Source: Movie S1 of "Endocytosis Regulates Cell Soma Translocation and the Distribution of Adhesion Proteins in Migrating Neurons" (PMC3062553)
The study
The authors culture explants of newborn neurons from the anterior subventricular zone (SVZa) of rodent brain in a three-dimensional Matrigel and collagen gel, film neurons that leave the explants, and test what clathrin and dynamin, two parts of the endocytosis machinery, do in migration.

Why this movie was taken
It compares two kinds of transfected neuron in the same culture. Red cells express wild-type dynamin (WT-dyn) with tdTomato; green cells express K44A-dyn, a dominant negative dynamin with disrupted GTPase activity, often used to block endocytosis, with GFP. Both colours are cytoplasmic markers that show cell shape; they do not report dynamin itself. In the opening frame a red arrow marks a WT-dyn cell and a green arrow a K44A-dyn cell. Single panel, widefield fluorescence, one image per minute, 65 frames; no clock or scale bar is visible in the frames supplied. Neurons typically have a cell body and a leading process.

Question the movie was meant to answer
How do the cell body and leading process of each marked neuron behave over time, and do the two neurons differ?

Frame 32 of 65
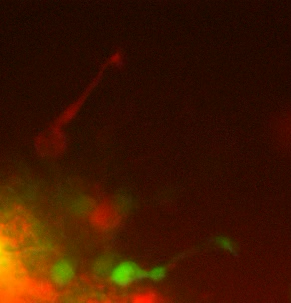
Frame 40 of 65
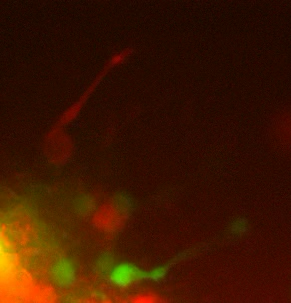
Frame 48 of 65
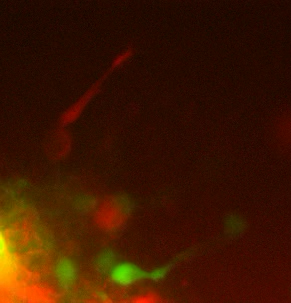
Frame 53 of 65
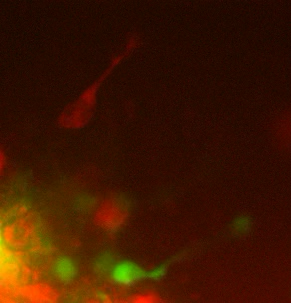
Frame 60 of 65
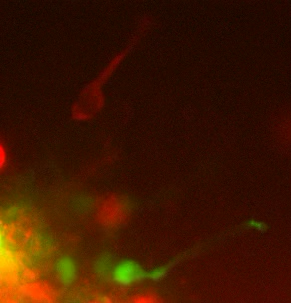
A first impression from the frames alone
Two successive somal jumps appear to use different preparations. Before the first jump the soma dims and empties into a swelling that stands for more than twenty minutes, with a narrow neck and no bright rear cap. Before the second, a bright cytoplasmic cap gathers behind a dim oval, probably the nucleus (clear in frames 59-61), and a swelling is present for only about three minutes. It is established that neurons can use both forward pulling and rear actomyosin pushing. I infer that the balance may shift from slow front loading to rear pushing between consecutive jumps in one cell, or that leaving the explant margin removes a barrier. Focus and nuclear orientation could produce some of the cap.

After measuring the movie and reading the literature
One neuron's two jumps begin from different states
One young neuron jumps twice and its cytoplasm is arranged differently before each jump, but a bright back end also forms during the first jump, so the film does not show two different ways of moving.

No myosin, actin, nuclear or centrosome marker was filmed, so whether this neuron pushed or pulled cannot be tested. What can be tested is where its cytoplasm lay, in one cell making two jumps.

A newborn neuron moves in a cycle: a bulge forms in the leading process, the nucleus squeezes into it, and the rear is pulled up. The first reader saw slow front loading before jump 1 and a rear cap before jump 2. Much of that is there. A detached bulge stands for about 24 minutes before jump 1 (frames 27-51) while the rearmost 38 pixels fall from 50% to 27% of the cell's signal. Before jump 2 it is detached for only 3-4 minutes, although the soma front is already bright in 53-59.

The cap is not exclusive to jump 2. It appears in both jumps: in 51-52 the rear 95th percentile is 1.9-2.1 times the soma centre, against 1.65-2.6 in 55-60. Only jump 2 has it minutes beforehand. One measurement favours the reader: rear signal falls about 40% before jump 1 and rises 22-35% before and during jump 2, in opposite directions at all three thresholds. The cap's contrast also grows because the soma centre dims around what is probably the nucleus.

I expected the cap to be a remnant of jump 1. The rear lump of 52 does join the new soma in 53, but the cap is indistinct in 54 and re-emerges by 57, so that descent is inferred. Focus is ambiguous too: raw edge sharpness rises at 53 and matching blur removes 40-60% of the excess contrast, yet contrast-normalised sharpness overlaps.

In Movie S5, one of four other movies, a long bulge is followed by a pointed rear and a shorter bulge before drug. Its first bulge predates filming, and transmitted light cannot show the cap.

The paper prints both jumps in Fig. 2B without comparing them. It reports transient rear bulbs in normal cells and draws dilation and rear contraction as one cycle. Elsewhere, bulges average about 11 minutes and vary with pause length, and pulling and pushing are described as cooperating. I found no comparison of consecutive jumps, in a limited search.

I favour one ordinary cycle run twice from different starting states (65%). A true change of force is possible (12%) but unsupported by a cytoplasmic dye and one pair of jumps.

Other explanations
1. Real shift from front loading/pulling to rear pushing (about 12%). For: opposite rear-signal trends, robust to threshold; cap distinct for 5-6 min before jump 2; shorter detached swelling. Against: cap also in jump 1 (51-52); bright front also before jump 2; cytoplasmic tdTomato reports volume, not force; n = 1 pair.
2. Focus, height or soma shape as the main cause of the cap difference (about 15%; a partial contribution is likelier). For: raw edge gradient rises at 53; blur removes 40-60% of excess contrast. Against: contrast-normalised sharpness overlaps; static cells change only about 10%; excess survives blur.
3. Release from the explant margin (about 8% as main cause). For: jump 1 starts beside the explant. Against: S5, away from visible explant, also had a long then shorter swelling, though 1 cell.
4. WT-dynamin overexpression: untested, no untransfected fluorescent neuron.

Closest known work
Nearest: PMC7642122 (opened by passage): in cortical interneurons swelling lasts 11.27 ± 0.99 min in controls, 18.31 with JNK inhibition (WT 10.47, knockout 7.86). Same: swelling duration varies and lengthens with pause. Differs: averages over cells, not consecutive jumps; no rear cap in the passages read. What is left: one cell with two differently prepared consecutive jumps, n = 1.
PMC3062553 (opened): same cell and cycle; no comparison of jumps.
PMC7490296 (opened by passage): rear actomyosin pushing, process pulling and dynein pulling cooperate; no switching between consecutive jumps in passages read.
PMC5532600 (opened by passage): repeating dilation and nuclear entry.
PMC11338266 (opening only): pulling/pushing adaptation in cancer cells.
Schaar & McConnell 2005 and Martini & Valdeolmillos 2010: cited there, not opened.

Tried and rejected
Splices and background change: none. Global focus drift: static cells' sharpness changes only about 10%. My first claim that the cap was simply inherited: narrowed, since it is indistinct in 54 and rear signal rises from 55. My claim that focus explains half: weakened by contrast-normalised sharpness. Automated neck detection missed visible necks, so durations are by eye. Fixed-axis strips clip the early cell, so ratios use segmentation. Totals in 22-23 lose the process tip and were not used. No paper comparing consecutive jumps was found.

